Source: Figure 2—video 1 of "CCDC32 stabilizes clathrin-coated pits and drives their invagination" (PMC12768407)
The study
The authors ask whether CCDC32, a small and poorly studied protein, has a role in clathrin-mediated endocytosis. They lower its level with siRNA in cultured human retinal pigment epithelial cells (ARPE-HPV) and follow clathrin-coated structures by live imaging, electron microscopy and biochemistry.

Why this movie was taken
It is the control of a pair; these cells received a non-targeting control siRNA, and the companion movie shows cells given CCDC32 siRNA. The cells stably express clathrin light chain a fused to eGFP (eGFP-CLCa), so the signal, shown in grey, reports clathrin. Imaging is TIRF microscopy, which lights only a thin layer (penetration depth set to 80 nm) next to the coverslip, at 37 °C. There is one panel and one channel. Images were taken at 1 frame/s for 7.5 min and playback is 25 times faster than real time; the file repeats frames and holds about 271 distinct ones. No clock or scale bar is visible in the frames supplied.

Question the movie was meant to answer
How do clathrin-coated structures at the cell surface look and behave over several minutes in cells with control siRNA?

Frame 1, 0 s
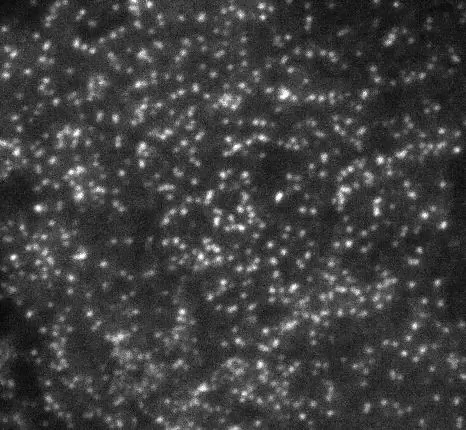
The adherent surface of these retinal pigment epithelial cells is covered with clathrin assemblies, the machinery that takes receptors and their cargo into the cell. From other work, AP2 adaptors bind PI(4,5)P2 and cargo at the plasma membrane and recruit clathrin triskelia, whose heavy and light chains polymerise into a lattice. A productive coat grows, bends the membrane into a pit and is cut free by dynamin, usually within tens of seconds to a couple of minutes; many early assemblies fall apart instead. This control keeps CCDC32, so it sets the normal pattern of initiation, growth and loss against which the knockdown will be judged.

At the start, eGFP-CLCa marks hundreds of separate puncta, so coat assembly is active across the membrane. Their brightness varies widely, as expected if coats of different sizes and stages coexist, although depth within the thin TIRF layer also affects brightness. Most are compact spots consistent with single pits. Brighter patches could be crowded pits or larger flat lattices, which this resolution cannot separate. Some puncta line up in rows and arcs, probably reflecting cortical or adhesion organisation, while sparse dark areas may be membrane lifted from the coverslip. Lifetimes and fates cannot be read from one frame.

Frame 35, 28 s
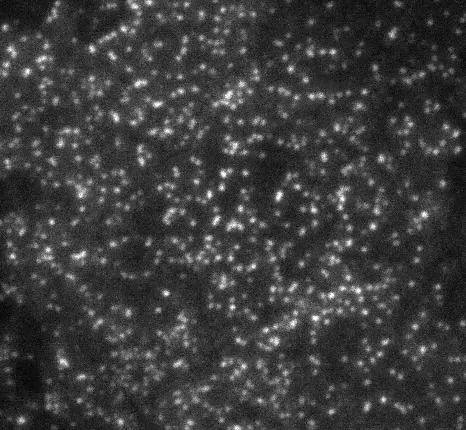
Coats are turning over one by one while the population as a whole stays about the same, as expected if new assembly roughly balances loss. The brightest isolated coat in the upper part of the cell holds its clathrin signal for about 20 s, then falls to the level of its neighbours by about 30 s. That fits a pit being cut free and uncoated (in other work by Hsc70 with auxilin or its relative GAK), but a coat coming apart in place or moving deeper would look the same. Elsewhere, a faint spot brightens sharply between 23 and 28 s, probably through rapid triskelion addition, though a clathrin-coated endosome nearing the membrane is possible.

Other coats, including a bright one near the cell's centre, persist throughout, so lifetimes differ. One long chain breaks up as members disappear, while a straight row largely stays. A faint arc sharpens around a clathrin-poor patch by 5 s and lasts, perhaps outlining membrane lifted from the coverslip.

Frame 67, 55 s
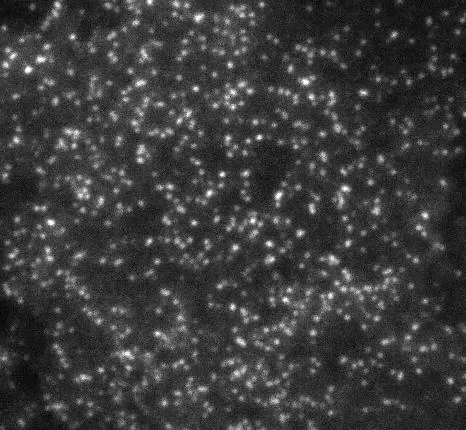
Coat assembly and loss continue in balance: the puncta stay about as dense at 55 s as at 28 s, while many individual coats have changed. Near the cell's centre, two neighbouring coats gain clathrin between 38 and 42 s and hold it to 55 s, consistent with growth followed by a plateau. The bright coat above them is still in place and has not lost clathrin, so it has kept a full signal for the whole 55 s.

A diffuse patch below the centre brightens at 32 s and is almost gone by 38 s. Its breadth and speed suggest clathrin on an endosome briefly entering the TIRF layer, or a cluster of pits lost nearly together.

Rows of coats also turn over. The oblique row in the upper cell and much of the long chain of the upper right disappear, while another row sharpens beside the dark lower-left margin by about 46 s. The membrane or cortex may pattern where coats form, but the rows are not fixed structures.

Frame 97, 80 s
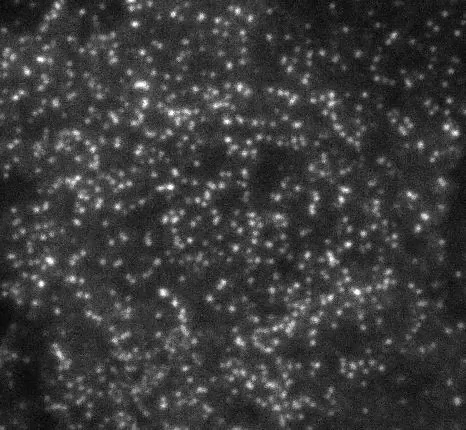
Coats reach different ends after different times, while their overall density stays similar, so initiation and loss still balance. The pair near the cell's centre stays bright to about 70 s; the upper member then drops by 73 s and the lower by 76 s. After some 30 s at full brightness these neighbours end within a few seconds of each other, which may be chance or a shared start. The long-lived coat above them dips at about 64-66 s, partly recovers, and has only a modest signal by 80 s, so its site probably holds more than one unresolved coat rather than a permanent lattice. A bright coat near the left margin loses most of its clathrin within about 8 s, an abrupt loss that suits scission and uncoating, though rapid disassembly is not excluded.

Elsewhere, a site in the upper left that has held clathrin since the start becomes slightly brighter and broader from about 72 s, perhaps through lattice growth or a close neighbour. Another coat brightens by 68 s at the head of a curved row in the lower cell and persists. A curved chain also sharpens in the upper right, so local membrane or cortex probably favours renewed assembly there.

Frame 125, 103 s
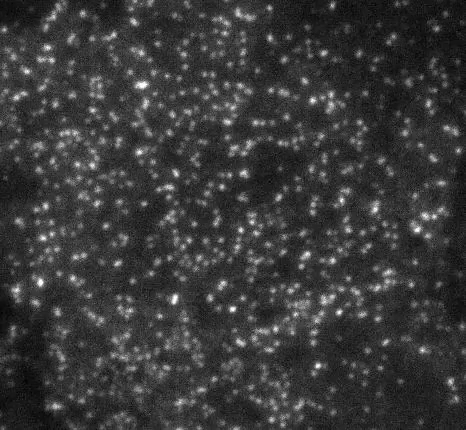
Coat turnover continues at an even density, with neighbours now clearly out of step. The coat heading the curved row in the lower cell loses clathrin between 80 and 92 s, while an adjacent site brightens by 96 s and stays bright, probably a separate coat growing there. The rest of that row fades by 103 s. A bright coat near the left margin survives until about 96 s and then disappears within roughly 7 s, consistent with scission and uncoating, though disassembly is possible. By contrast, the broad coat in the upper left keeps its signal throughout, suggesting a larger or slower lattice, or several unresolved pits.

The chain in the upper right breaks up by about 92 s, so its organisation was temporary. The clathrin-poor patch persists, and coats along its upper edge form a more continuous arc by 103 s, supporting a lasting local constraint, perhaps lifted membrane or cortex. Near the right margin, a cluster gains bright coats after about 96 s.

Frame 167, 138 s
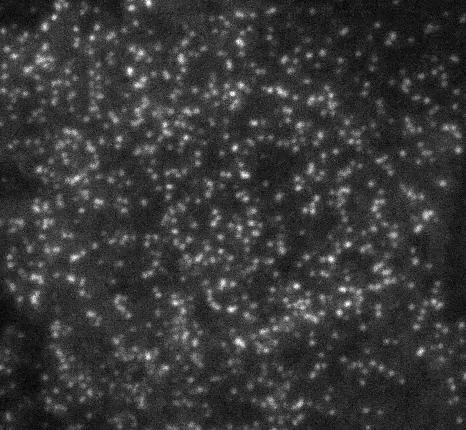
Coat initiation and loss still balance, and some endings can now be timed closely. The broad site in the upper left holds its clathrin to about 121 s, loses nearly half within about 5 s, then partly regains it by 138 s. Because this site has been occupied since the start, it behaves more like several neighbouring coats, or a reused site, than one pit with a single lifetime; the partial loss argues against a uniformly stable plaque. A coat beside it brightens between 115 and 121 s and stays bright to 138 s. In the lower cell, a bright coat holds to 107 s and is lost within about 3 s, fast enough for scission and uncoating, though movement out of the TIRF layer could look the same.

A ring of coats on the cell's left side keeps its outline while individual members change, and its lower edge gains clathrin from 121 s. Local membrane or cortex probably guides repeated assembly there. By contrast, the arc above the clathrin-poor patch breaks up while the patch remains, so a lasting boundary does not keep every site along it occupied.

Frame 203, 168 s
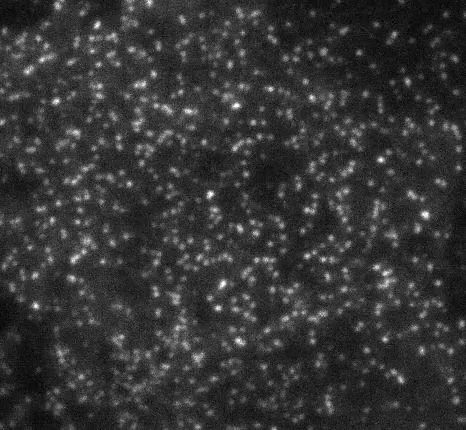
Coats keep initiating and leaving at a similar overall density, and the time courses now contrast clearly. Near the cell's centre, one coat gains clathrin quickly between about 142 and 148 s and then more slowly, to become one of the brightest by 168 s, as expected if triskelia are added to a growing pit. In the upper left, the coat that brightened between 115 and 121 s declines from about 145 s and is nearly gone by 165 s, so it was bright for roughly 40 s, compatible with a completed pit. Above it, one site peaks at about 148 s and fades over some 5 s; then a broad flash appears close by at 153 s and is gone within about 2 s. That is far too brief for a pit to assemble, so the flash is more likely a clathrin-coated endosome or vesicle passing through the TIRF layer; in other work on these cells such 'visitors' make up about 10% of detected structures [PMC7192580].

In the lower cell, a short curved chain disperses by 148 s while the bright coat above it persists to 168 s, so neighbours still end independently. The ring on the left loses its closed outline after 143 s, although puncta still line its lower edge, so any local constraint there guides assembly only loosely.

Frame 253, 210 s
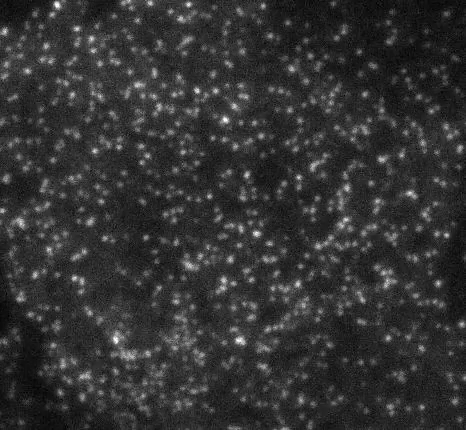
Coats still form and leave out of step while overall density holds, and similar coats now end abruptly in different parts of the cell. The coat near the cell's centre that grew from about 142 s dims only slightly from about 175 s, keeps most of its clathrin to 188 s and is lost by 192 s, after about 50 s. Growth, plateau and sudden loss are what a pit ending in scission and uncoating would show, though abrupt collapse or inward movement is possible. The bright coat in the upper cell is likewise lost between 175 and 184 s, leaving only dim puncta. A nearby coat brightens by 196 s and holds to 210 s.

The bright coat in the lower cell dims after 168 s, but its site is bright again by 203 s, suggesting either reuse of a favoured site or one coat fluctuating. A curved chain right of centre sharpens by 196 s, while an oblique row on the left fades after 175 s, so patterned assembly remains transient.

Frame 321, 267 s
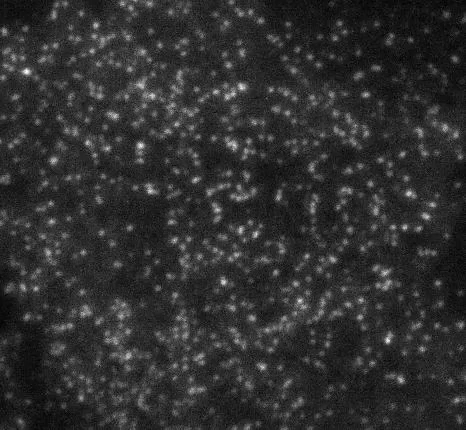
Coat initiation and loss remain roughly balanced, while lifetimes and endings stay varied. In the upper left, the broad, long-occupied site gains clathrin again by 226 s, holds a bright plateau to about 253 s and is weaker by 258 s, so a further coat probably grew and was lost at a site that is used repeatedly. Near the centre, another spot brightens and vanishes within about 8 s, peaking at 218 s. That is shorter than the roughly 20 s or more typical of productive pits in these cells [PMC7192580], so an abortive assembly or a coated endosome visiting the TIRF layer is more likely than a completed pit. The bright coat in the upper cell instead fades over tens of seconds, closer to gradual disassembly or slow withdrawal from the TIRF layer. A coat near the upper left margin, bright from 238 s, persists to 267 s.

Patterned assembly also renews. A column right of centre sharpens from about 238 s, and short rows near the centre become distinct only between 258 and 267 s. Nearby sites gaining clathrin together suggests a shared local influence, perhaps cortex or membrane contact, although small depth changes could contribute.

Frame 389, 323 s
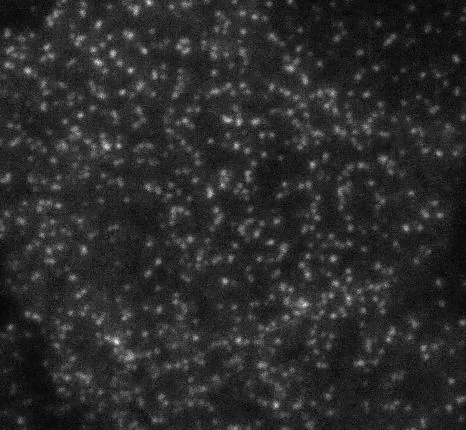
Coats keep starting and ending independently, and density stays similar, so this control still shows no build-up of stalled structures. Left of centre, the upper member of a stacked pair is bright through 286 s and weakens soon after, while its partner gains clathrin by about 282 s, stays bright to 295 s and is faint by 298 s. The partner's loss within about 3 s fits scission and uncoating, though collapse or inward movement is possible. The bright coat near the upper left margin keeps its plateau to about 280 s, steps down by 284 s and is much weaker by 298 s.

Other coats last longer. One in the upper cell brightens by 295 s and is still visible at 323 s beside a neighbour; another below the centre fluctuates in brightness but its site stays occupied throughout, by one coat or successive ones.

Right of centre, coats line a curved border around a clathrin-poor patch by 314 s, probably another influence of cortex or membrane contact on assembly.

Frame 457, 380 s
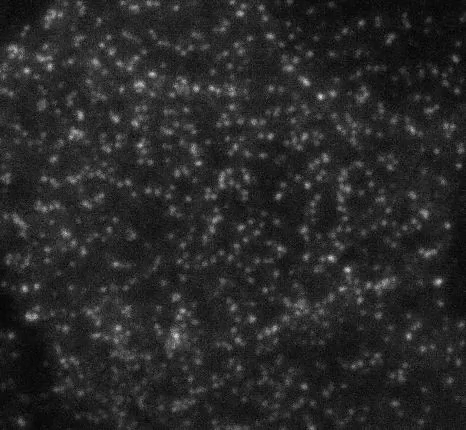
Coats keep assembling and leaving out of step at similar density, but some sites now hold clathrin much longer than others. In the lower left, a bright coat loses most of its signal between 323 and 332 s, fast enough for scission and uncoating, though collapse or inward movement is possible. Near the centre, a coat brightens by 352 s, stays bright to 361 s and weakens by 371 s, leaving a modest signal, so a neighbouring or residual coat probably remains. By contrast, a coat in the upper left stays bright from 332 to 380 s and broadens, suggesting slower growth or an unresolved neighbour.

In the lower cell, a broad patch gains clathrin by 371 s and persists to 380 s, more likely crowded coats than a passing endosome.

An arc across the upper cell is clearest at 342 s and then breaks up. The border right of centre still holds coats along its left side at 380 s, so any local constraint there outlasts the individual coats.

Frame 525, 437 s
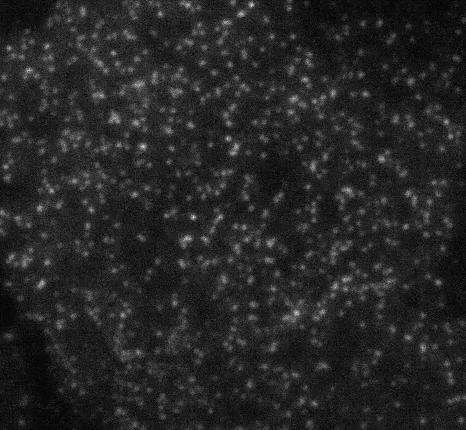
Coats keep initiating and leaving out of step to near the end of the recording, so nothing in this control suggests that coats accumulate or run out. In the upper left, two neighbours part ways: one holds its clathrin to about 418 s and fades by 428 s, while the other stays bright from 380 to 437 s, so it is a slower coat or a reused site. Nearby, a short column of clathrin holds to 418 s and is nearly gone by 428 s. That suits scission and uncoating of unresolved pits, though collapse or inward movement remains possible. An elongated patch sharpens by 399 s and weakens after 418 s, more like adjacent coats than a stable plaque.

The broad patch in the lower cell keeps most of its clathrin to about 412 s and then fades gradually, which supports crowded coats lost at different times. The upper row breaks up by 399 s, yet the oblique row at lower right stays occupied throughout. Beside the lower-left margin, a dim wedge opens by about 408 s, and its diffuse signal also falls, so the membrane probably lifts there rather than only losing coats. A similar gap lay there during the first minute, so the change is reversible.

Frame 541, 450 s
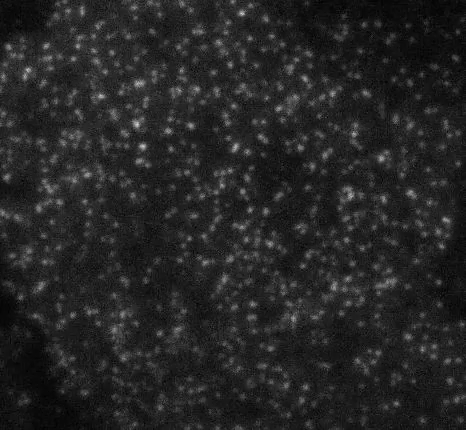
Coats are still starting and ending independently when the recording stops, at about the same density by eye as at the start. Near the centre, an isolated coat stays bright to 441 s and is nearly lost by 446 s, a drop within about 5 s that fits scission and uncoating, though collapse or inward movement is possible. In a close pair just above it, one member fades by about 443 s while its partner stays bright to 450 s, so loss is again decided coat by coat. A cluster below the centre weakens more gradually, as expected if several unresolved coats leave at different times.

In the upper left, one bright coat persists throughout, while the site above it gains clathrin from about 446 s, so assembly continues to the end. Over 7.5 min, these control cells sustain steady turnover with varied lifetimes. Clathrin alone cannot show which losses delivered cargo, so productive and abortive coats need tracking and further markers to separate.

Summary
The adherent membrane of these control cells continually builds and loses clathrin coats. In other work, AP2 recruits clathrin to membrane rich in PI(4,5)P2 and cargo, the lattice grows into a pit, dynamin cuts it free and Hsc70 with auxilin or GAK strips the coat [PMC12146748 for uncoating]. eGFP-CLCa reports only the clathrin part of this cycle.

About 700 spots are resolved at any time, from 0 to 450 s, although individual coats are replaced. A central coat grows from about 142 s, plateaus and is lost by 192 s; an upper-left coat is bright from about 118 to 155 s. Some losses take only a few seconds (107-110, 188-192, 295-298, 440-446 s), fitting scission and uncoating; others are gradual. A broad upper-left site is occupied from the start, partly empties at about 125 s and refills, so it is probably several coats or a reused site. Brief flashes of 1-2 s, as at 153 s, recur throughout and are more likely coated endosomes or vesicles crossing the TIRF layer than pits. Signal falls steadily by about 40-50%, probably mainly through photobleaching, so late brightness and counts of faint coats are less reliable.

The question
Control cells carry many mostly compact, separate coats of varied brightness, which appear, grow, plateau and disappear out of step. Simple tracking finds similar numbers of starts and ends through most of the recording. Complete tracks of at least 5 s have a median duration near 25 s, and bright ones near 60 s; crowding makes these approximate. Only about ten sites stay occupied for the whole movie. The frames at 0, 80, 168, 323 and 450 s show the maintained population; the intervals at 107-110, 142-192 and 440-446 s show turnover most clearly.

The movie answers the question clearly for appearance and continuing turnover, but only partly for behaviour: productive fractions need further markers or many more tracked cells, and clathrin loss alone does not prove internalisation. It cannot show what CCDC32 does without the knockdown movie.

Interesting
First, an arc right of centre is present at 0 s, thins at about 60-80 s and otherwise stays lined with clathrin in nearly the same place, clear again at 323 s, while single coats come and go. The membrane or cortex may retain a template for assembly. I am fairly sure of the recurrence, unsure of its cause. Imaging actin, adhesions and clathrin together, then perturbing actin, would test this.

Second, some sites, including one below the centre and one near the upper right, hold clathrin at all five times shown. These may be reused hotspots or long-lived coats; I am fairly sure of occupancy only. Denser tracking with AP2 and dynamin, plus a pH-sensitive cargo to detect scission, would separate these.

Third, the dark area at the lower-left margin widens slightly after about 330 s, and a neighbouring wedge dims from about 408 s in both coats and diffuse clathrin. The membrane may have lifted or the edge retracted, with local loss of coats alone less likely. I am moderately sure of the change, which is modest. A membrane dye with TIRF, epifluorescence and interference reflection would distinguish these.

